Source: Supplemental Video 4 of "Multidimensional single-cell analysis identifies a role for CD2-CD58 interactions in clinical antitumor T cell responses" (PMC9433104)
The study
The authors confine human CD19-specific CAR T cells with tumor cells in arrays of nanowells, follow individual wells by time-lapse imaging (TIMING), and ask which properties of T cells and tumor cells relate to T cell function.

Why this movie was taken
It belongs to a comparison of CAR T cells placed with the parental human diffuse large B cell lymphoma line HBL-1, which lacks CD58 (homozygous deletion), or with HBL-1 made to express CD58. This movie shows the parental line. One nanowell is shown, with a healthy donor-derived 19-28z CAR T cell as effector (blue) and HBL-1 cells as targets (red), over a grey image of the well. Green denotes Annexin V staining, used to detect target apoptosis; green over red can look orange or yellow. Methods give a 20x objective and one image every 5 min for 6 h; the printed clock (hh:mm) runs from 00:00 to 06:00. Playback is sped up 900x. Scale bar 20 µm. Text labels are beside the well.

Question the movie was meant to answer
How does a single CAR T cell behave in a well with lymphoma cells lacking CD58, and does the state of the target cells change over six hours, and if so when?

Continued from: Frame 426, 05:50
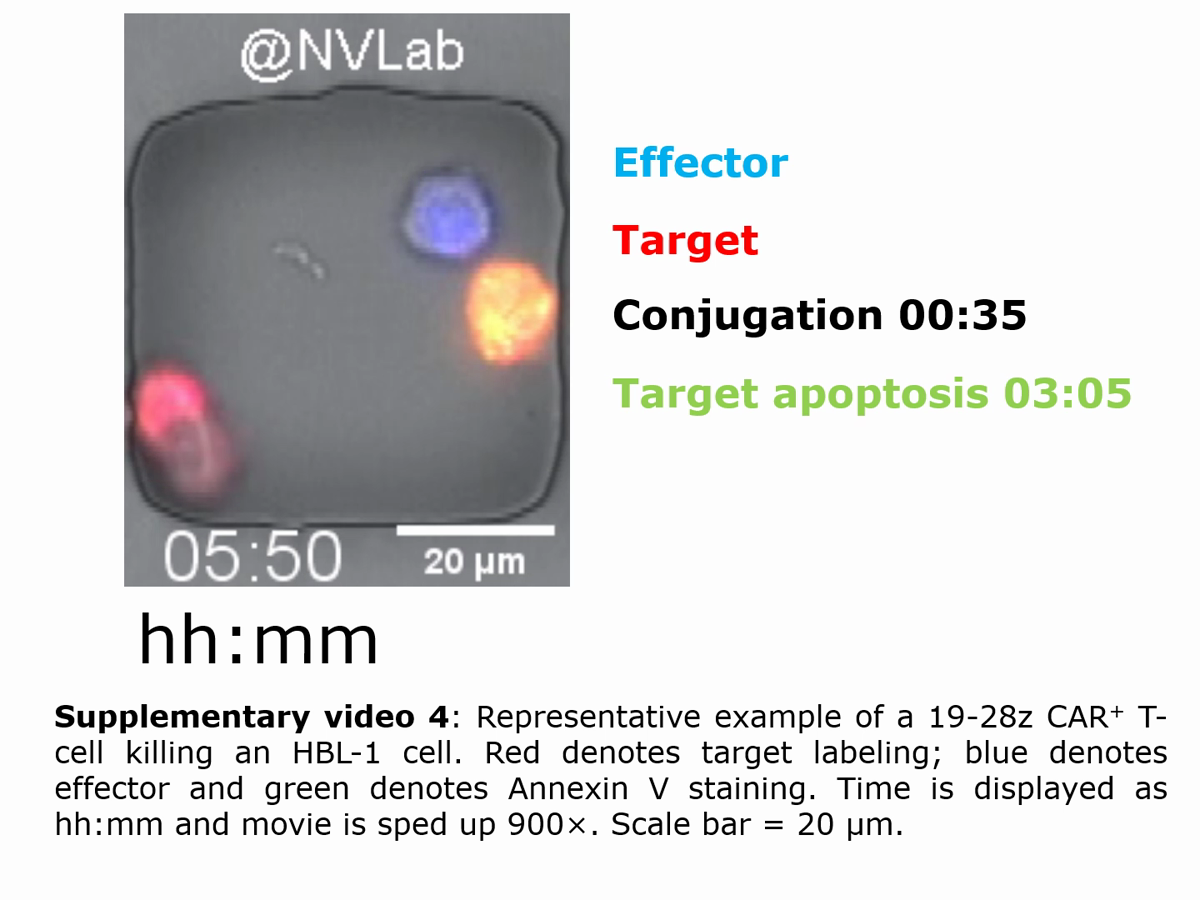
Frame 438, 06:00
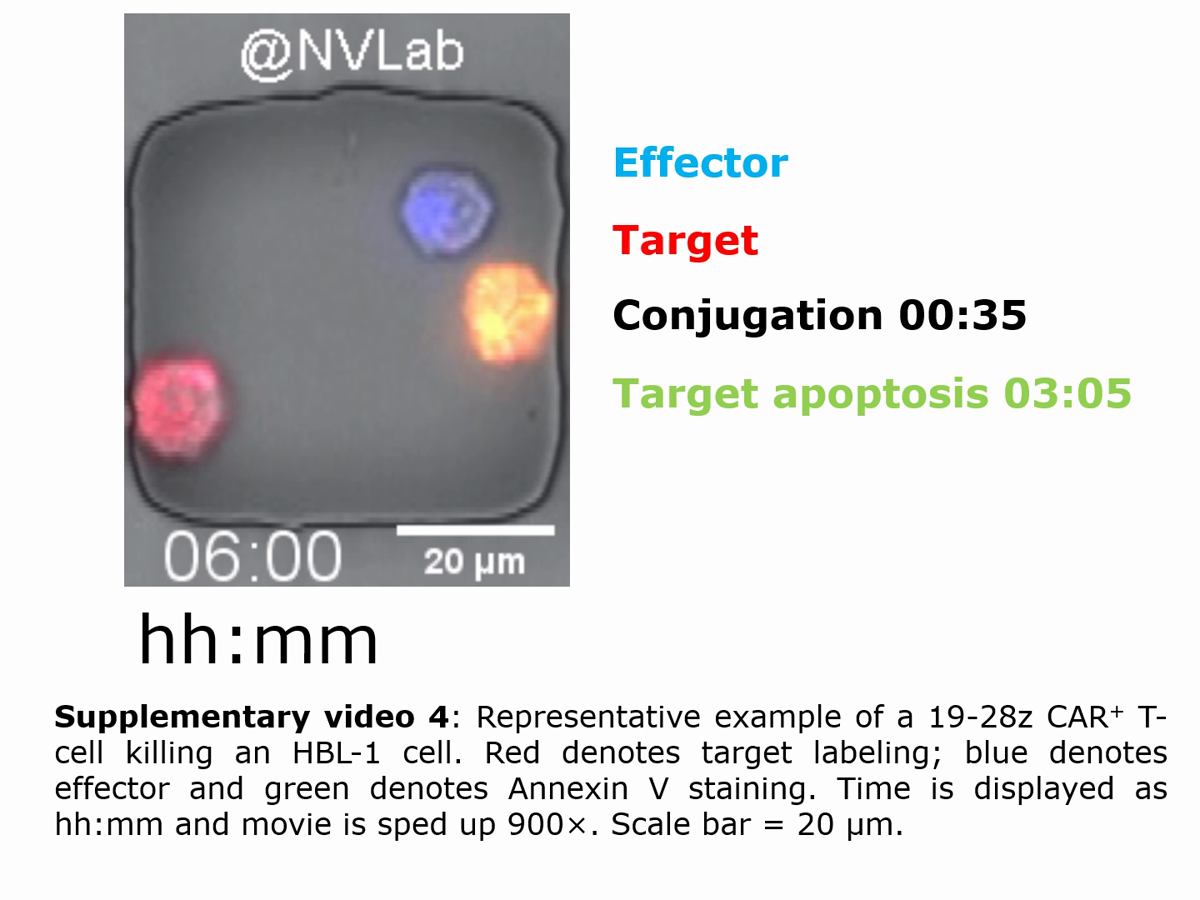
The untouched HBL-1 cell pulls its large dye-poor lobe back in by 05:55 and is round, about 12 µm across and evenly labelled by 06:00, still without clear Annexin V signal. That recovery settles the doubt from 05:50: the lobe was reversible motility, probably actomyosin-driven, not the start of death. This cell has survived six hours in the same well, so the death remains confined to the contacted cell.

The CAR T cell stays round beside the corpse, with a narrow gap and its dye mostly on the far side, so there is no sign of a renewed synapse. It has not resumed searching; whether it is exhausted, recovering or merely pausing cannot be told. The corpse is unchanged.

Overall, one CAR T cell killed one CD58-deficient target, but collapse came 150 min after conjugation and release more than two hours later. In the study's companion well with CD58-expressing HBL-1, one T cell killed two targets, marked as apoptotic 55 and 45 min after conjugation, yet also stayed on its corpses to the end. Late release therefore need not come from CD58 loss. Nor was the first hit clearly late here, since clear Annexin V staining also took 55 min. Missing CD2 costimulation could still have slowed the later steps, which many wells would have to test.

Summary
A CAR T cell crawls until its CAR binds CD19, then forms a conjugate through which it can deliver perforin and granzymes; neither molecule is visible here. This T cell searched with frequent reversals at 1-3 µm/min or more, met one of two HBL-1 cells at 00:35 and rounded up against it by 00:40. The pair moved around the well without separating, and the T cell later crawled over its target. The contacted target gained a clear but dim Annexin V rim by 01:30, reporting exposed phosphatidylserine, yet stayed smooth and round until 03:00, widening slightly. By 03:05 it had collapsed with a bubble, and Annexin V then climbed for about 30 min and stayed high. The T cell extended lobes but held on until 05:10-05:20, tugging the corpse as it left, then stayed nearby without resuming its search. The untouched HBL-1 cell kept changing shape and remained Annexin V-negative through 06:00, so the death was probably caused by T cell contact rather than general poor health.

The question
The movie answers this clearly for one well. The CAR T cell conjugates with one CD58-deficient target at 00:35, holds it for about 4.6-4.75 h and kills it, but never touches the second. The contacted target changes in two steps: clear Annexin V signal at 01:30 (faint at 01:25), then collapse at 03:05, which the authors mark as apoptosis. The frames at 00:55 (attached, unmarked), 02:35 (marked, smooth), 03:55 (strongly marked) and 06:00 (T cell free, second target unmarked) show the sequence. CD58 is therefore not strictly required for killing. In the companion CD58-expressing well, one T cell killed two targets, each marked within 55 min of conjugation, but it too stayed on its corpses. First Annexin V staining took 55 min here as well, so the contrast depends on which event is timed. Whether CD58 loss slows killing needs many wells of each kind.

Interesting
1. The target exposed phosphatidylserine about 95 min before collapsing. Perforin alone can expose this lipid in cells that still exclude propidium iodide (PMC3171411), so the dim rim may mark a first hit, with later hits or slow caspase activation committing the cell. I am confident of the delay, not the cause; imaging caspase-3 and calcium reporters with a viability dye would test it.

2. The T cell held the corpse for over two hours while still extending lobes, and the corpse shifted about 1 µm after it at 04:15 and again at 05:15, springing back each time. A mechanical tether is therefore likely; its molecules are unknown. Adding CD19- or LFA-1-blocking antibody after collapse, with T cell calcium imaging, would separate continued CAR signalling from adhesion.

3. The target made its last clear lobes at 00:55, about half an hour before staining, while its neighbour stayed motile. Early cortical actin failure is possible, but T cell contact or chance could also explain it in one cell. Imaging F-actin in the target, with killing-deficient (perforin-knockout) CAR T cells as controls, would distinguish these.

